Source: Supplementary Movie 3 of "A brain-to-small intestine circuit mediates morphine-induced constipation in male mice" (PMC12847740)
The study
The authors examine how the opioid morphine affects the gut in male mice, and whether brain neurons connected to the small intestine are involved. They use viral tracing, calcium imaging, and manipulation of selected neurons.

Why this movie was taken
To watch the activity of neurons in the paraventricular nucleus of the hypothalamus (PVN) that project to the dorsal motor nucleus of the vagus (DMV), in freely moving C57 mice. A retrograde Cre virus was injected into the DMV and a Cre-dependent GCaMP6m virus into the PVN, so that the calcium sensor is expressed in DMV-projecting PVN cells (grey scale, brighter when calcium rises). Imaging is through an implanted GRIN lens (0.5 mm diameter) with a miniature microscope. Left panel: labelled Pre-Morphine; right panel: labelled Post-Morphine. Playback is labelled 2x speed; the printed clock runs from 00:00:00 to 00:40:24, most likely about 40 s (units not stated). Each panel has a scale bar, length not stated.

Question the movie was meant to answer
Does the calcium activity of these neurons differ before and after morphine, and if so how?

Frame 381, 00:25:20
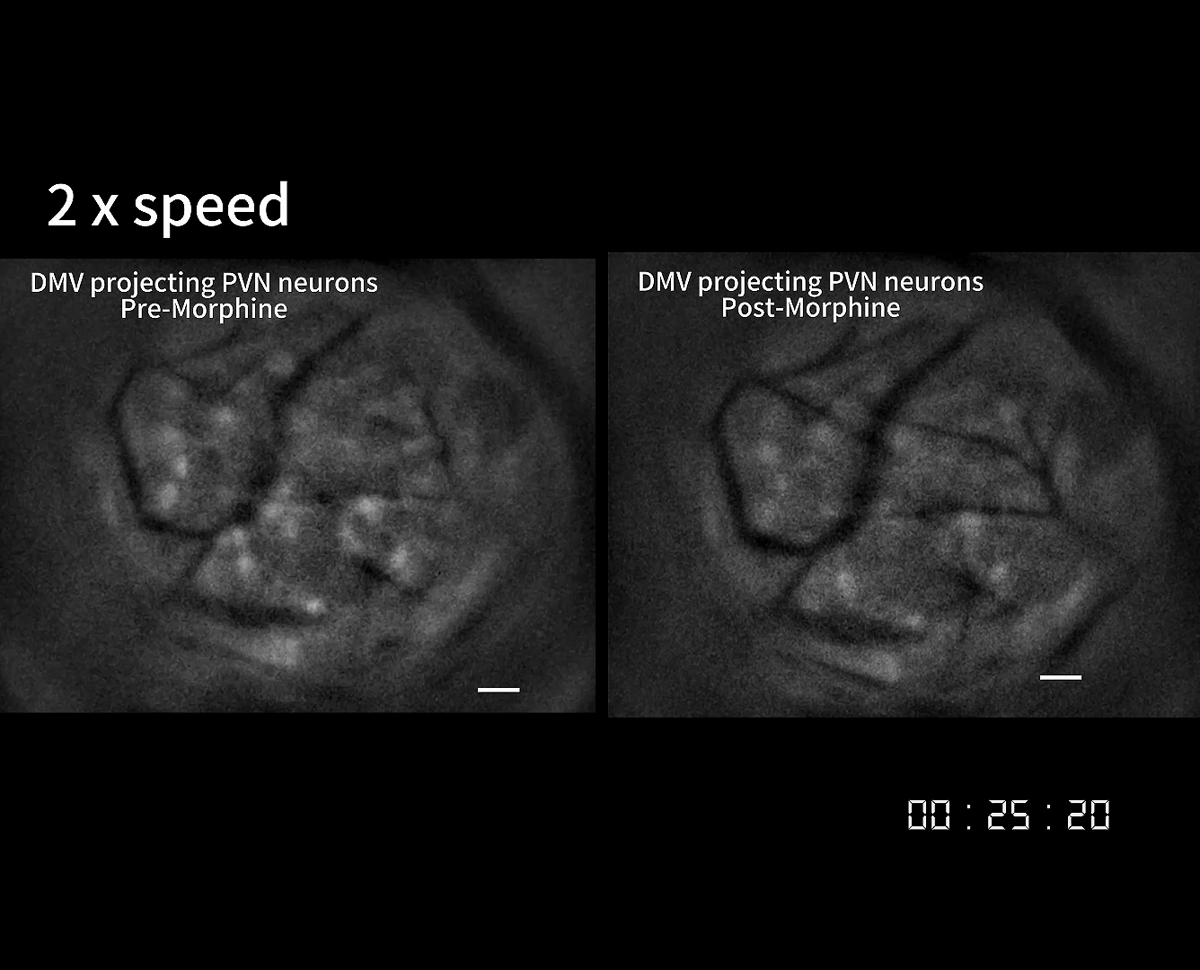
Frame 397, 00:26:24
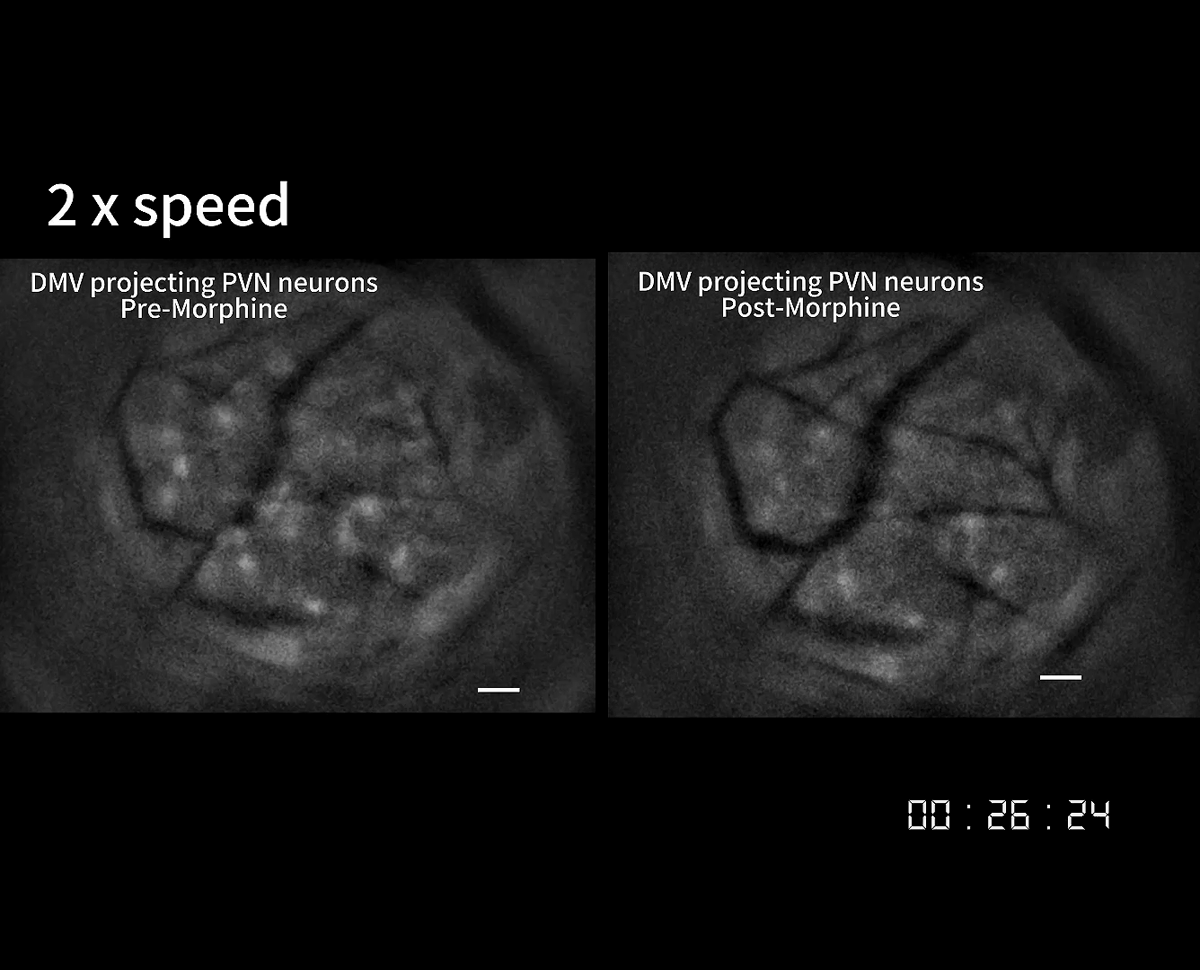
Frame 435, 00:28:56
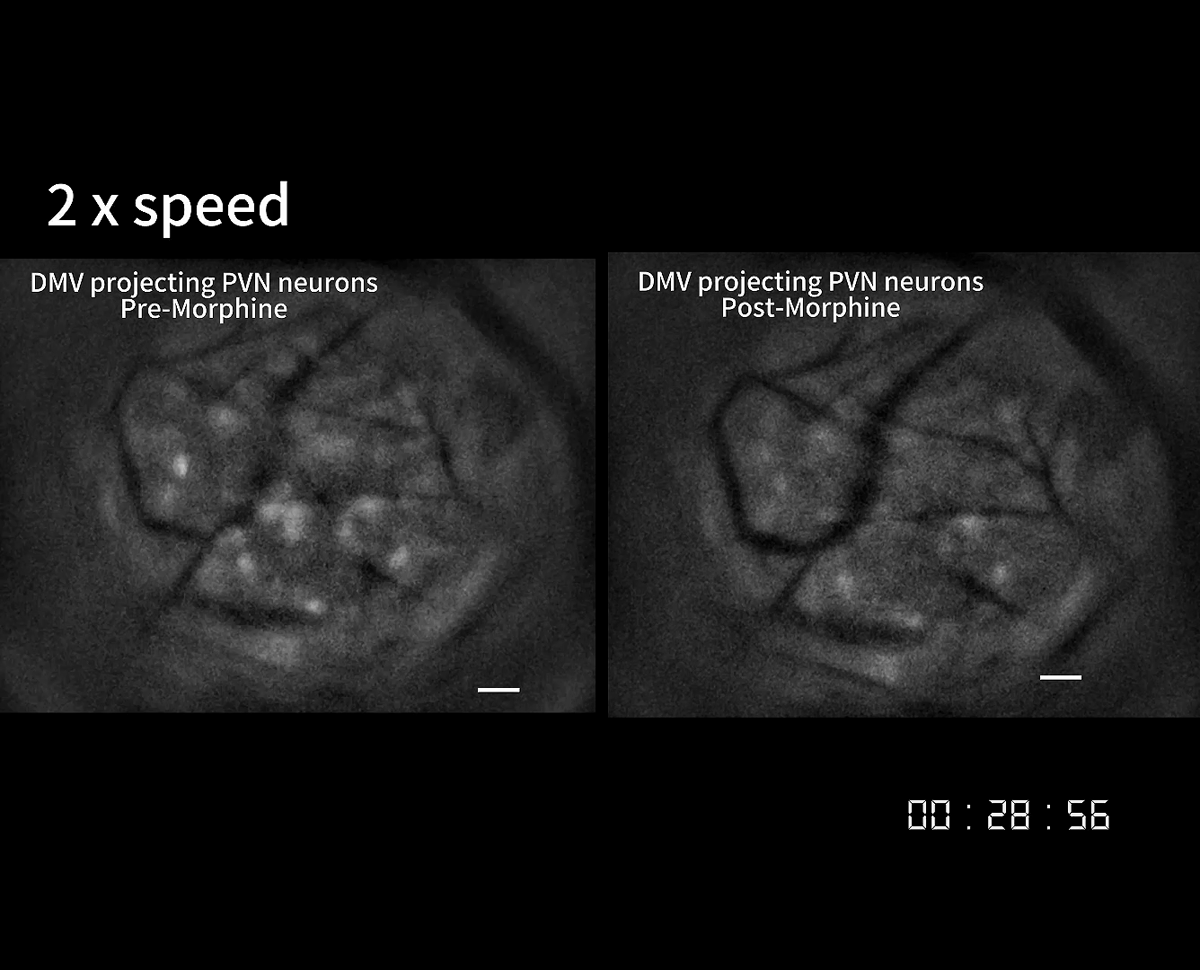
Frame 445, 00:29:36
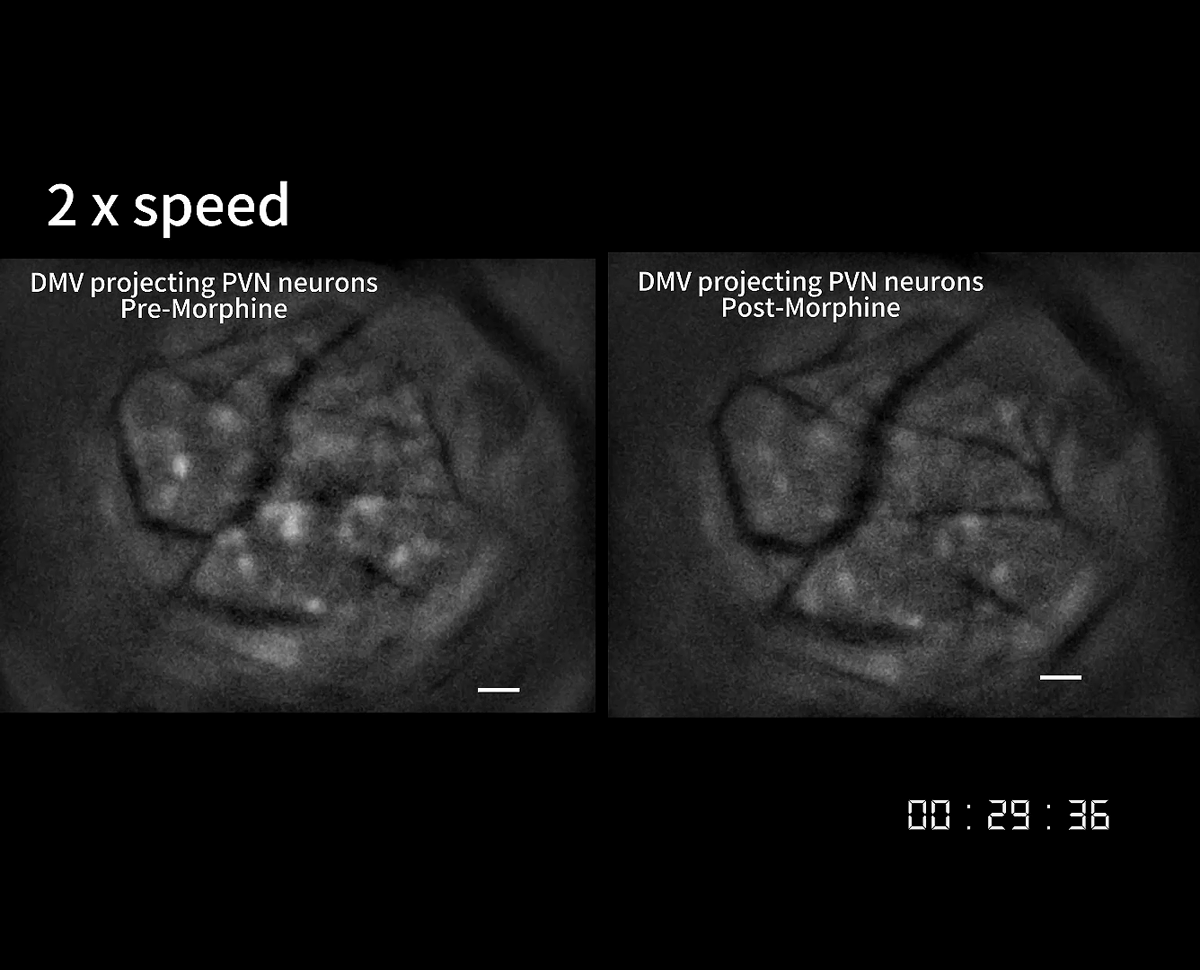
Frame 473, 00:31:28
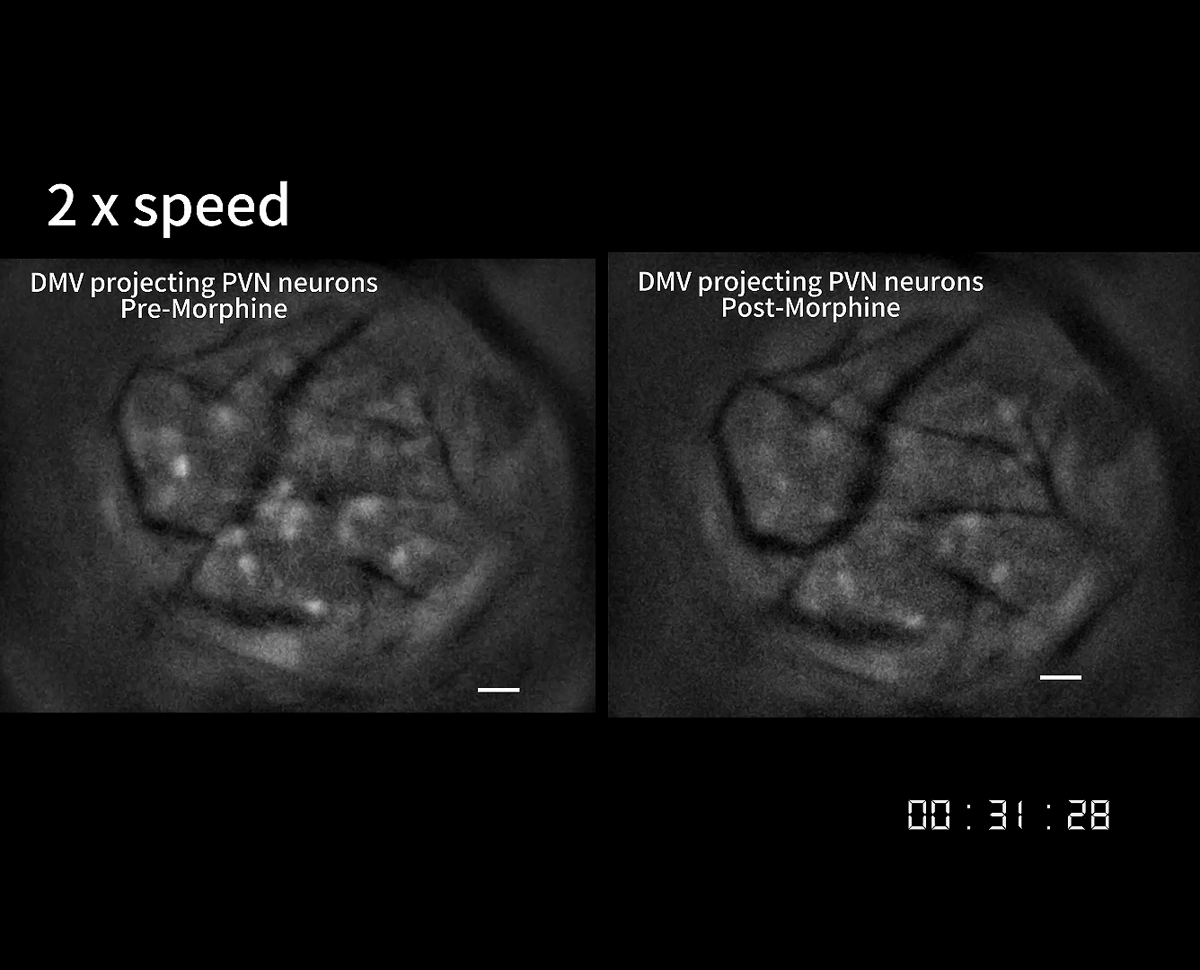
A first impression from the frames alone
One neuron enters a long-lasting high-calcium state in both recordings, each time by slow or stepped build-up. Seen: before morphine this soma rises from about 23:52, climbs in further steps near 26:25 and 28:00, and remains clearly visible to the end, while the outer soma beside it makes transients that fall by half in about one clock unit. After morphine the matching soma ramps slowly from about 36:15, jumps near 38:50 and is still bright at 40:24. Known: plateau potentials and phasic bursts support prolonged firing in some hypothalamic neurons, notably vasopressin cells. Inference: this cell may have a two-state (quiet or sustained) firing mode that morphine leaves available, perhaps delaying its onset. Average event counts would hide this, because one sustained state counts as one or two events. The second plateau is cut off by the end of the movie, so its length is unknown.

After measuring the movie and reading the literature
One neuron's calcium builds slowly before and after morphine
In one mouse, the same brain cell brightens by slow, stepped build-up both before and after morphine, but only the first rise is filmed long enough to be called lasting, so a special on/off firing mode is not shown.

What cannot be tested comes first. A two-state firing mode needs repeated epochs with measured dwell times, voltage and cell type. This clip gives one cell in one mouse, one partly decaying epoch before morphine and one onset cut off afterwards. Lasting elevation is seen in 1 of 2 panels, and in both panels for 0 of 8 cells clearly active in both.

The cell itself is real and is the same in both panels. Aligning the blood vessels puts the two somata within about a pixel, and both brightenings have the same soma shape. The image is steady, vessel contrast beside the cell shows no matching step, and the surroundings do not brighten.

Before morphine the cell climbs in at least five steps from about clock 24 to 30.5, dips between some, loses nearly half its rise by about 35, then stays raised to the end. After morphine it ramps from about 35.9 and jumps at 38.4, about two units before the clip ends. So the build-up is confirmed twice and the lasting state once.

The simplest account is calcium adding up during a spell of raised firing. Firing was not measured; this is inference. The late shoulder counts partly for the first reader: decay at a neighbour's rate predicts 24-28 where 60 is seen, so activity must have continued, unless clearance is as slow as the slowest fitted cell. But the same cell once cleared quickly. Nor is it unusual: 7 of 28 cells have long events before morphine, and it ranks fifth in amplitude there. A two-level fit beats one level, but does so clearly in 10 of 28 cells before and 6 of 28 after, so it is no sign of bistability.

Shared drive is a live alternative source. Two of 27 other cells correlate strongly with the target in each panel, more than time-shifted controls on average, though the pre-morphine count is within their range, and the post-morphine partners do not follow it before morphine.

The paper reports transient frequency; Fig. 5e and Supplementary Fig. 7f show sharp events. Its Methods excluded atypical kinetics, so slow epochs may be under-represented, which is inference. Ramping and prolonged calcium in single PVN neurons is known, as are phasic states in vasopressin cells. What is left is a small example in a projection-defined cell. The full 30-minute recordings would decide.

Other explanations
1. Cell-intrinsic bistability or plateau potential (first reader): about 8%. For: step-and-hold shape, sustained late shoulder pre, post jump from about 50 to 83 in about half a unit, highest two-level score of 28 cells in post. Against: lasting elevation in 1 of 2 panels, no measured dwell, partial decays, two-level fit not specific. Published vasopressin bursts average 83-154 s, longer than this clip. 
2. Shared slow input or behavioural state, as the source of the drive (overlaps with the best explanation): about 30%. For: 2 of 27 other cells correlate with the target above 0.7 in each panel; time-shifted controls give on average 0.32 (pre) and 0.12 (post), maximum 3 and 1. Post, two somata rise with it (r=0.75, 0.73). Against: the pre count lies within the shifted range; those two post partners do not follow it pre (r=0.00, 0.04); 25 of 27 cells do not follow in either panel; each correlation rests on one rise. 
3. Focus, drift, bleed-through or different cells: under 5%. Against: checks. Some pre steps lie near outer-soma events (25.3, 29.7), but 26.4 and 28.0 do not. 
4. Slow sensor or calcium clearance as the sole cause: about 10%. For: tau 9.4 nearly predicts the shoulder. Against: fast fall at 13-16; the decline to 62 by 35 then levels off. 
5. Morphine delaying onset: not testable; clip times are not tied to injection.

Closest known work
Nearest: PMC11938375 (passages opened): two-photon calcium imaging of single PVH neurons in behaving mice finds type-dependent ramping, slow return to baseline and prolonged activation. Same: slow single-cell calcium in this nucleus. Differs: task-evoked, not projection-defined, no morphine. What is left as new: one DMV-projecting PVN cell followed through slow build-ups before and after morphine, a small descriptive addition. 
PMC3475655 (passages opened): vasopressin cells alternate silence with bursts lasting tens of seconds, modelled as emergent bistability. Differs: spikes, repeated bursts with measured dwell times, identified cells, no morphine. 
PMC11475727 (passages opened): review of phasic vasopressin spiking; argues that activity within a burst can be ordinary input-driven spiking. 
PMC9278954 (passages opened): PVN CRH neurons switch in vivo between rhythmic bursting and continuous single spiking through recurrent inhibition. Differs: CRH cells, anaesthetised optrode recording. 
PMC12071343 (passages opened): PVN oxytocin population calcium stays raised after a looming stimulus. Differs: photometry, evoked. 
PMC11798570 (passages opened): morphine-related firing of PVN oxytocin/vasopressin neurons ex vivo. Differs: no imaging, no states. 
8 searches, open papers only.

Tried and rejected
Different cells: rejected by registration. Drift and vessel-contrast change: rejected. Neuropil: surround flat. Bleed-through: timing and shape do not fit. Uniquely slow cell: rejected, 7 of 28 pre cells have long events; the first survey included weak regions, so the 28-cell set from both panels replaces it. Two-level mixture as proof of bistability: rejected as non-specific. Pure decay of early transients as the cause of the late shoulder: rejected at neighbour-like decay times. Same ensemble in both panels: the two post partners do not follow pre. DMV movie as replicate: motion streaks. Pre/post speed comparison: cadence differs, and the slower post decay could be playback or biology. Clock as minutes: unlikely, recordings lasted 30 min and the clock passes 40.

